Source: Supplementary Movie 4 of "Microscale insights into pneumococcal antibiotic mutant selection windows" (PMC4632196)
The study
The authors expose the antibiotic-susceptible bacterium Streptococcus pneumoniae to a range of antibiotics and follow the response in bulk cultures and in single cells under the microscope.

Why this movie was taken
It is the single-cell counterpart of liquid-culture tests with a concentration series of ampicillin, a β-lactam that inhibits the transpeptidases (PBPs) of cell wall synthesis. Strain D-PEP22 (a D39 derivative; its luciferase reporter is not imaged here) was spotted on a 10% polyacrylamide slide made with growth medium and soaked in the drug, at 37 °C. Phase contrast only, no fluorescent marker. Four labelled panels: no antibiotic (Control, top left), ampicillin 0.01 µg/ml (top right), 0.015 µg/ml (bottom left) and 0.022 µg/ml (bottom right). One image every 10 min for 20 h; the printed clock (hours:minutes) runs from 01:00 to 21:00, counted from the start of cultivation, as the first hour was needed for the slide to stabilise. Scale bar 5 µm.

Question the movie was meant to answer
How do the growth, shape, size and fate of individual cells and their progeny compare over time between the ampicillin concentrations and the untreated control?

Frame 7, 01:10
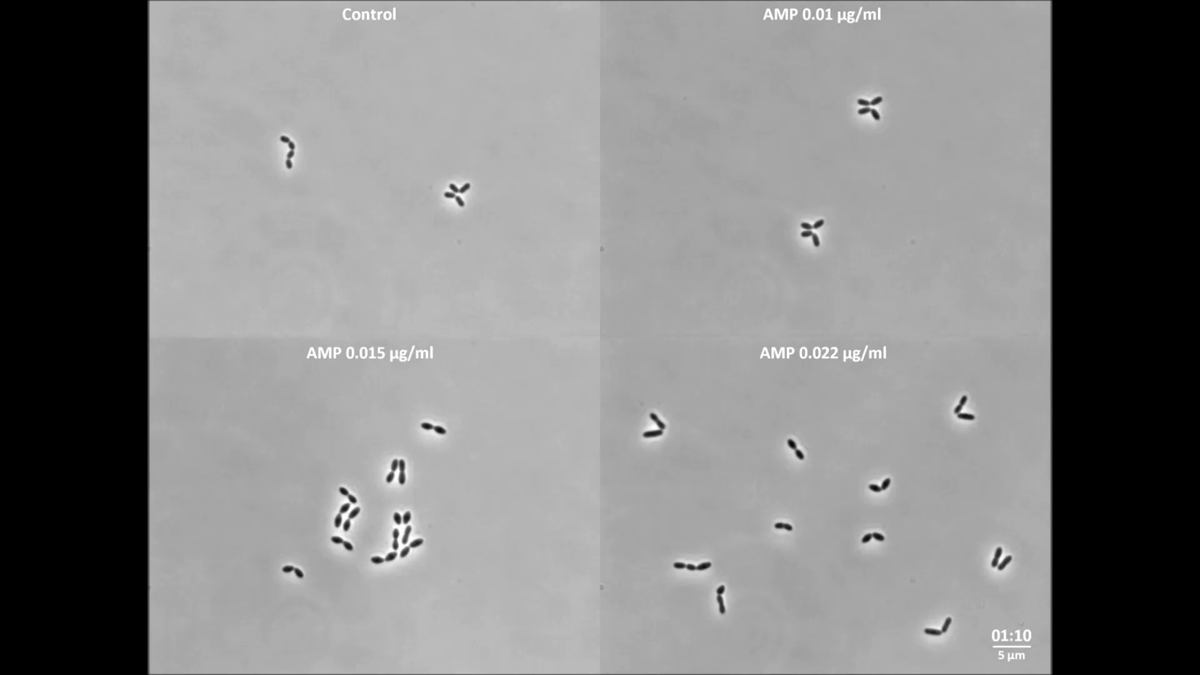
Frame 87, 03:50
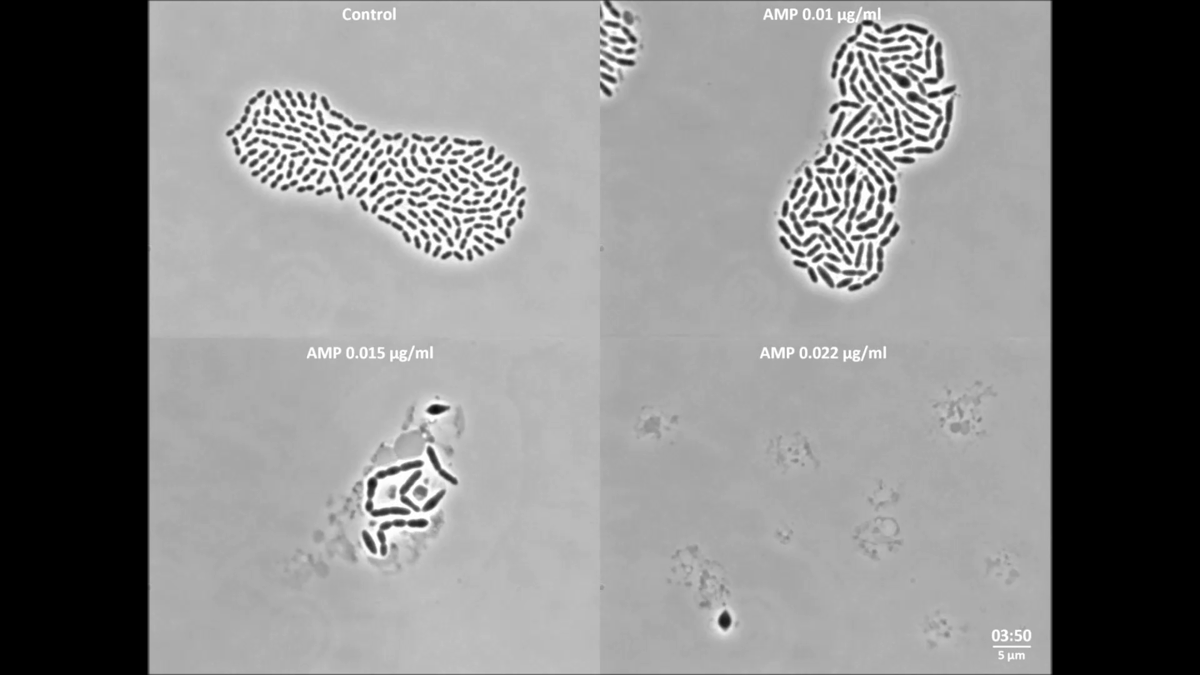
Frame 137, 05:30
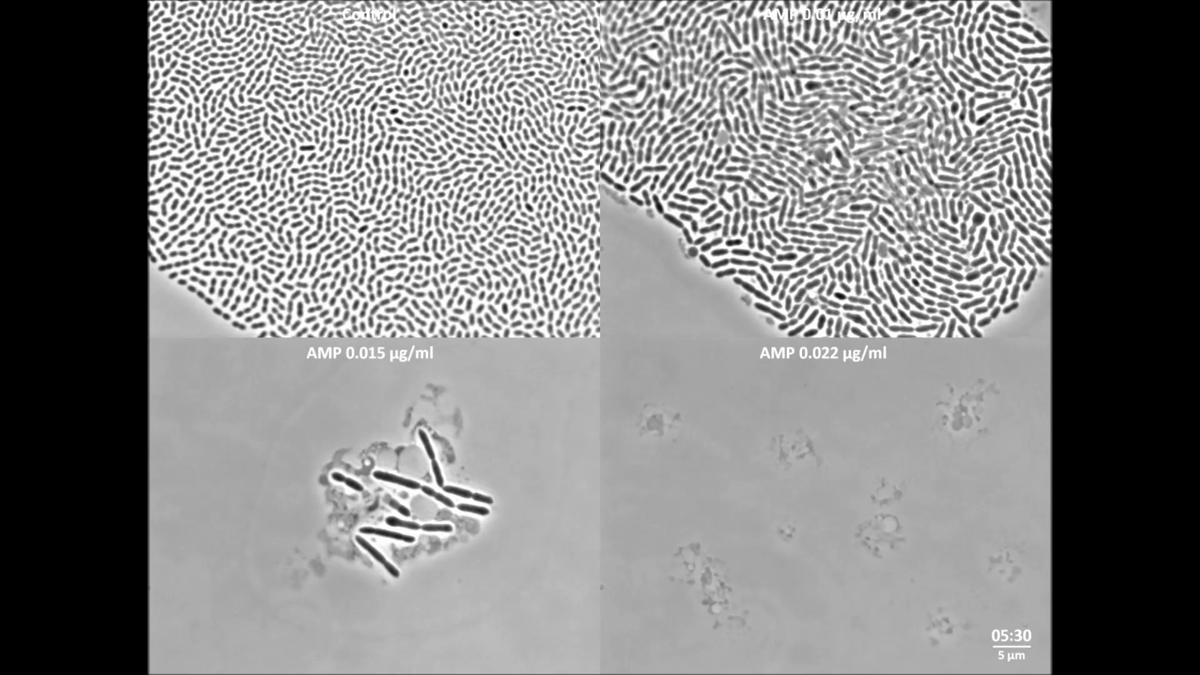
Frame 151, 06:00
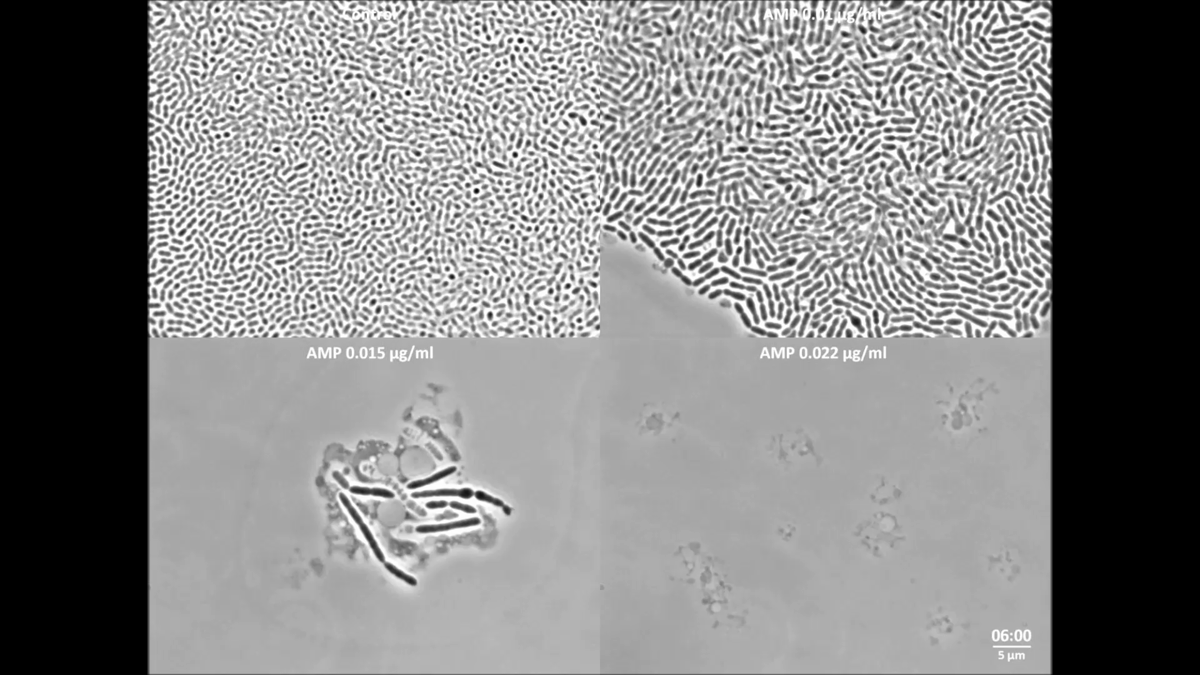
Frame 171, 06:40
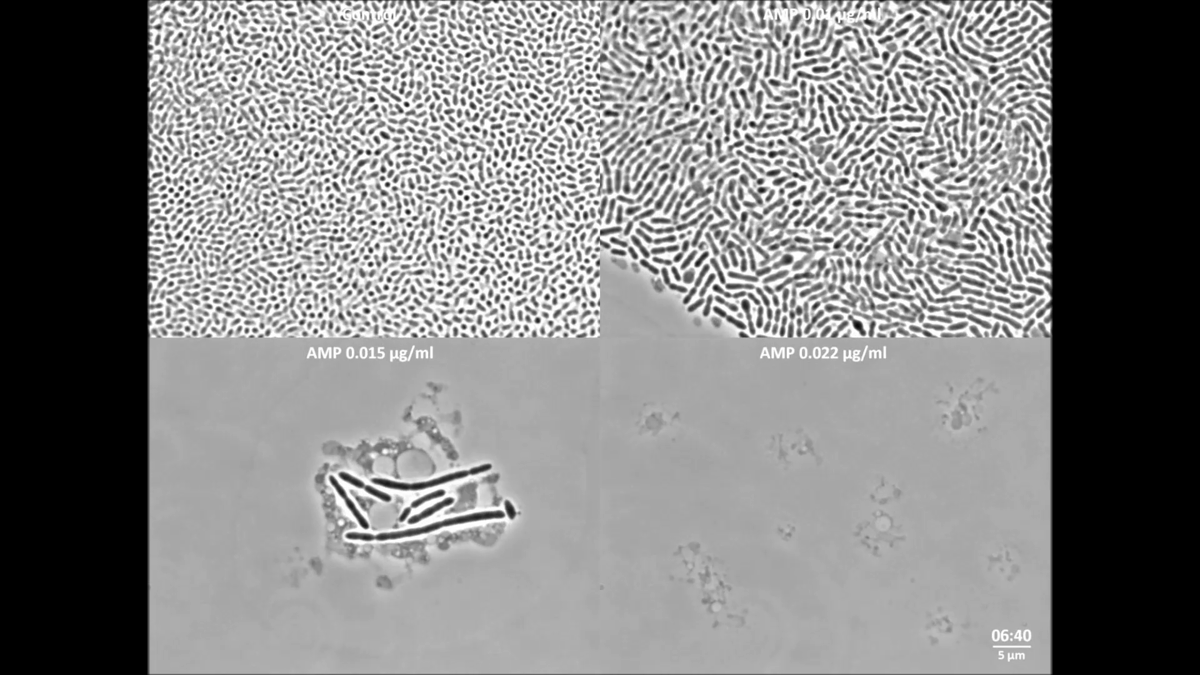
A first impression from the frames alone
One dose gives two successive shapes: early midcell-bulged lemons, then survivors that grow as uniform rods of up to about 16-21 µm. Seen: bulged cells dominate by 01:40-02:00, while later descendants lengthen many-fold at nearly constant width with shallow constrictions. Known: PBP2x depletion gives lemon shapes. Inference: the later rods suggest a different balance of inhibition, such as a lower free drug concentration, compensation by peripheral synthesis, or selection of cells with another PBP occupancy. Rod-like filaments at near-normal biomass growth are striking for an ovococcus.

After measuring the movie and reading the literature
Ampicillin survivors: from bulging cells to rod-like chains
In one cluster at one intermediate ampicillin dose, most pneumococci swelled in the middle and burst, while descendants of a few went on as longer, slimmer cells in rod-like chains, some lengthening as fast as untreated bacteria grow, until they too burst.

Partly inhibited pneumococci are known to bulge at midcell ('lemons') or to elongate. The claim is that one ampicillin dose, 0.015 µg/ml, gives both in succession. The proposed causes, a changed PBP balance or falling drug, cannot be tested in this phase-contrast movie, and only one cluster was filmed.

The shape shift is real in that cluster. Median maximal width rose from 0.70 to 0.89 µm by 1:40-2:20 (40% of 87 object-time points wider than 0.95 µm) and fell to 0.75 µm at 4:10-6:40 (5% of 174). Length/width rose from 2.3 to 6.0. Untreated and 0.01 panels show no bulge phase; at 0.022 cells bulge alike and all lyse by about 4:00.

Two parts fail. The 16-21 µm 'uniform rods' are chains with about 3-7 constrictions, and an intact end cell outlived the lysis of the 18-µm object. Their units, up to about 6 µm, are still much longer than 1.2-µm control cells. The phases also overlap: wide objects return from 1% to 11% after 5:40, as two swollen ends and one lemon. Rods are wider than untreated cells, and no slimmer than the treated cells at 1:00.

Three of three objects chosen for traceability doubled in length in 28-32 min, against 36 min for control colony area. Lysing objects were not sampled, one object's final stall was left out, and total biomass rose and collapsed repeatedly.

Two rod lineages were followed back by eye. In one, a clear lemon pinched off a narrow polar cell that became a rod. In the other, the ancestor was a slender spindle whose neighbours swelled and burst. So founder-fixed shape is contradicted for one lineage of two; selection of already slimmer cells remains open. I infer that cells completing constrictions escape a critical swelling. A fall in free drug is less likely, because bulging recurs and no survivor remains by about 9:30, but is not excluded.

The sequence repeats in one of two other β-lactam movies: in cephalexin (Movie 5) the bulge is later and weaker and the chains outgrow; capsule-less cells (Movie 6) show no clear lemon phase.

The source paper describes cephalexin outgrowth as heteroresistance and notes ampicillin induces it poorly. Its Fig. 3d prints lemons at 2 h and rods at 5 h of this cluster, although the text read names only lemons. The nearest outside paper opened, PMC9363119, reports amoxicillin elongation before lysis. What remains new is small: the measured width fall and elongation rate, and one lemon-to-rod lineage.

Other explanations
1. Falling free ampicillin (decay, or uptake by debris): ~15%. For: survivors appear late and amid debris. Against: bulging recurs at 5:40-7:10 and all survivors lyse. No drug measurement; not excluded.
2. Selection of cells that were already slimmer: ~20%. For: mass lysis precedes the rods, and one of two followed ancestors was a slender spindle, not a clear lemon. Against: the other was a lemon (1 of 2), and all survivors die. This refutes founder-fixed shape for one lineage only.
3. Ordinary chains with unresolved septa: partly true, not a full account. For: deep constrictions, an end cell that survived lysis, ghosts with bands. Against: units longer than 3 µm without visible constriction, versus 1.2-µm controls; septa too thin for phase contrast could still divide them.
4. Artefact (held frames, threshold, halo): <5%. Held frames removed and the same threshold finds no bulge phase in control or 0.01. Absolute widths depend on threshold, and crowding lowers them somewhat.

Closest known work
Nearest: PMC4632196 (source, opened), Fig. 3d prints both shapes and describes the like cephalexin outcome. Nearest outside: PMC9363119 (opened, passages): amoxicillin-treated pneumococci elongate, then lyse; PBP2x depletion lengthens cells; mevalonate depletion gives filaments with blocked constriction. Same: elongation before lysis under an aminopenicillin. Different: no lemon-then-rod sequence in the passages read.
PMC3983041 (opened, passages): ΔgpsB cells elongate and burst; cites lemon shapes on PBP2x reduction (Berg et al.).
PMC5965867 (not opened, search text only): Lactococcus filaments.
Berg 2013 and Tsui 2014 not opened.
Left as new: the measured width fall and the elongation rate in this cluster, and one lineage from lemon to rod.

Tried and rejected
Ghost bands as proof of septa: the best ghost has 3 bands, but 3% of 147 random debris lines have as many, bands are not stable at the next time point, and other ghosts give none or irregular ones. Max/mean width ratio: 1.25-1.44 throughout, no clear separation of phases, because constrictions also raise it. Measurements against the reading: wide objects back to 11% at 5:40-6:40; stall of one followed object; cephalexin bulge later and weaker, with 8% wide at 4:10-6:40. Rods at 0.75 µm are wider than controls (0.50) and no slimmer than the treated cells at 1:00 (0.70). Literature searches found no direct match, which is weak evidence of absence.

